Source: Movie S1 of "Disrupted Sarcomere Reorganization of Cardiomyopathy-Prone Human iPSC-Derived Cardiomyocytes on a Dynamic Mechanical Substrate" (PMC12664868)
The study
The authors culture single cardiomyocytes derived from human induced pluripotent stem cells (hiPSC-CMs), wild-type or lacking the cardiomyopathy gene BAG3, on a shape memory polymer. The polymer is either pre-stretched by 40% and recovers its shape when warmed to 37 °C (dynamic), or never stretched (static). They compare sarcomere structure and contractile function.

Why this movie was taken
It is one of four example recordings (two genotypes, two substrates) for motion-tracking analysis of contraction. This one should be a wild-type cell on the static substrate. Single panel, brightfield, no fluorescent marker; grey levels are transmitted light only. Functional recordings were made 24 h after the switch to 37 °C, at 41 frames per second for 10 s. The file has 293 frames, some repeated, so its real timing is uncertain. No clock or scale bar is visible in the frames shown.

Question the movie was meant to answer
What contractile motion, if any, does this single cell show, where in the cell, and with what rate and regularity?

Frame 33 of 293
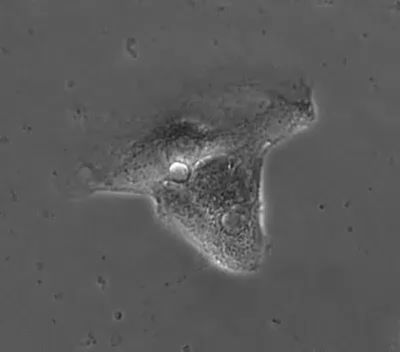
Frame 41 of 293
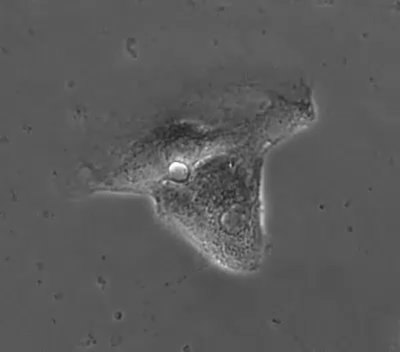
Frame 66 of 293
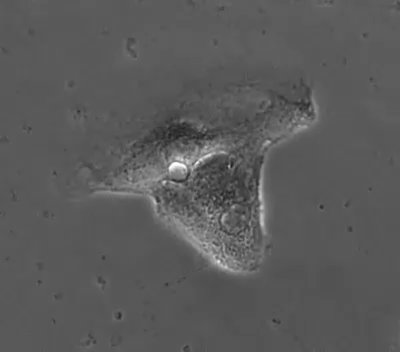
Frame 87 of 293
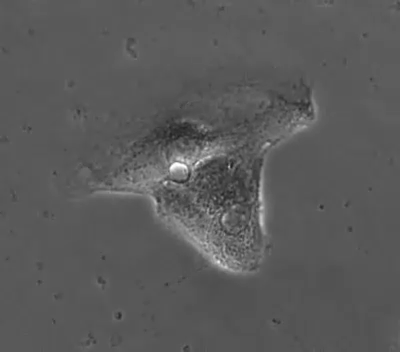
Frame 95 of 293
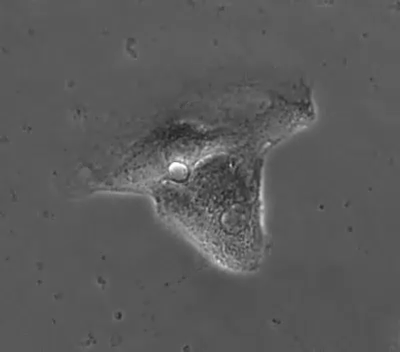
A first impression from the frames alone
One side relaxes first and overshoots its resting place while the other is still drawn in, in all five beats. Seen: in every beat the sphere and nearby cytoplasm recoil first and pass outward beyond rest (near frames 45, 99, 155, 212 and 269), while the opposite notch is still partly drawn in. Inference: the early-relaxing region is stretched by the late-relaxing one, so relaxation inside one cell is an asynchronous tug-of-war with a fixed spatial order. A single whole-cell displacement trace would mix the two sides and could misreport relaxation time. Viscoelastic rebound could contribute.

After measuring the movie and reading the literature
Part of a heart cell rebounds past rest
In one lab-grown human heart muscle cell, in all five beats filmed, the left-centre lets go first and moves more than half a pixel beyond its resting place while other parts are still drawn in, but whether it is pulled, squeezed out or simply springs back is not known.

The cause cannot be settled from this movie: it has no sarcomere, calcium or force signal, and the one available test of the proposed link, overshoot size against what remains drawn in on the far side, gave no support (r = 0.25, five beats).

What is seen is firm, for one cell. In five of five beats the bright sphere is half relaxed 8-9 frames after onset and lies 0.56-0.83 px beyond rest at 13-15 frames. The notch across the cell is half relaxed at 13-16 frames and is still displaced 0.85-1.32 px. Nearby cytoplasm overshoots as much, artificial shifts are recovered, and the late displacement field is almost the same in every beat (correlation 0.93-0.95). The sphere's brightness centroid agrees in sign but gives a smaller effect.

The first reader thought that the late side stretches the early side. The centre-left is indeed about 2% longer horizontally than at rest, while the left flank, the upper left and the notch side are 1-3% shorter along their main directions. But a straight pull from the notch would hold the sphere in, and the sphere moves away from it. Two accounts remain. The outer left flank may shorten late and pull. Or the body, still short from top to bottom, may widen sideways: trunk area is unchanged within 0.2%, and the right edge also moves outward. I do not choose between them. Beats with more notch-side or flank shortening had, if anything, less overshoot, against a simple pull by either.

A passive slow rebound is a serious rival: two patterns carry 97% of the motion, and the late one decays with a nearly fixed shape. Tilt and two overlapping cells are less likely but untestable here.

None of the three other movies shows it (0 of 3); two had enough motion to test and one did not. These cells differ in genotype, shape and substrate, so the claim covers one cell only.

The paper gives whole-cell rates, velocities, intervals and a heatmap, without regional relaxation. Fig. 5a labels this cell dynamic, while the movie legends imply static, so nothing is concluded about substrate. In my tracking a whole-cell average hides the overshoot; the authors' software was not tested.

The nearest paper opened, PMC13574337, shows sarcomeres in such cells stretched past rest at the end of contraction in a tug-of-war. Left as new is the region's size and its fixed order in this cell. Labelled sarcomeres and calcium would decide.

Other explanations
(1) Passive viscoelastic slow mode of a cell or adhesions whose sarcomeres all relax together, about 0.25. For: two modes carry 97% of the motion (65% + 32%), and after +14 the field decays with a nearly fixed shape (correlation 0.98, 0.94, 0.90 at +18, +24, +30), as one slow relaxing mode would. Against: that pattern's projection rises from about 0 at +6 to about 7 at +12, during relaxation, though cancellation by the fast mode could hide an earlier start; the left flank shortens below rest after being stretched, and its tail is slower (half-time 12-13 frames against 5-8). (2) Out-of-plane tilt or thickness change seen as sideways motion, about 0.1. For: refractile sphere on a sloping body. Against: cytoplasmic texture moves the same amount. Not testable in one focal plane. (3) Two overlapping cells, about 0.1. For: bright arc across the body. Against: the paper calls it a single cell; I see one clear nucleus-like circle. Not testable without stain. (4) Drift, codec or tracking error, below 0.02: quiet background, fresh references after keyframes, 5/5 repetition.

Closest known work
Nearest: PMC13574337 (eLife; passages read). Same: hiPSC-CM sarcomeres extend well beyond rest, mostly at the end of contraction, while neighbours still contract, described as a tug-of-war; heterogeneity spans static to stochastic. Differs: single labelled sarcomeres on patterned gels; whole myofibrils never elongated beyond rest; popping stochastically independent. Left as new: a region tens of pixels wide, same order in 5/5 beats, in one unlabelled cell. PMC3984432 (passages read): sectors of single hiPSC-CMs move differently and some are pushed outward during contraction; the passages read do not report relaxation order or overshoot. PMC10355805 could not be opened. Searches gave no closer title; four of the ten allowed were adjacent phrasings, so this is not exhaustive.

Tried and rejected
Rejected: drift, keyframes, tracker bias, sphere-only optics; a straight pull by the notch (wrong sign). Against or unhelpful to my reading: across beats (n = 5) overshoot correlates 0.25 with notch residual, 0.37 with notch peak and -0.23 with sphere peak; more shortening of notch-to-centre (signed r = +0.58) or of the left flank (+0.32) goes with LESS overshoot, opposite to a pull by either. Only sphere-dark (-0.61) has the expected sign, and it contains the sphere itself. None is decisive at n = 5. The lower-left-body-to-centre line is already 0.59-0.92 px longer at peak, so its later extension is not special to relaxation. My first draft favoured a flank pull; the affine fits show sideways widening at constant trunk area fits as well, so that preference is withdrawn. Whole-cell trace: mean displacement falls to half at +16 frames, against +9 on the left and +18 on the right, and hides the overshoot; the authors' velocity software was not run, so a misreported relaxation time in the paper is untested.

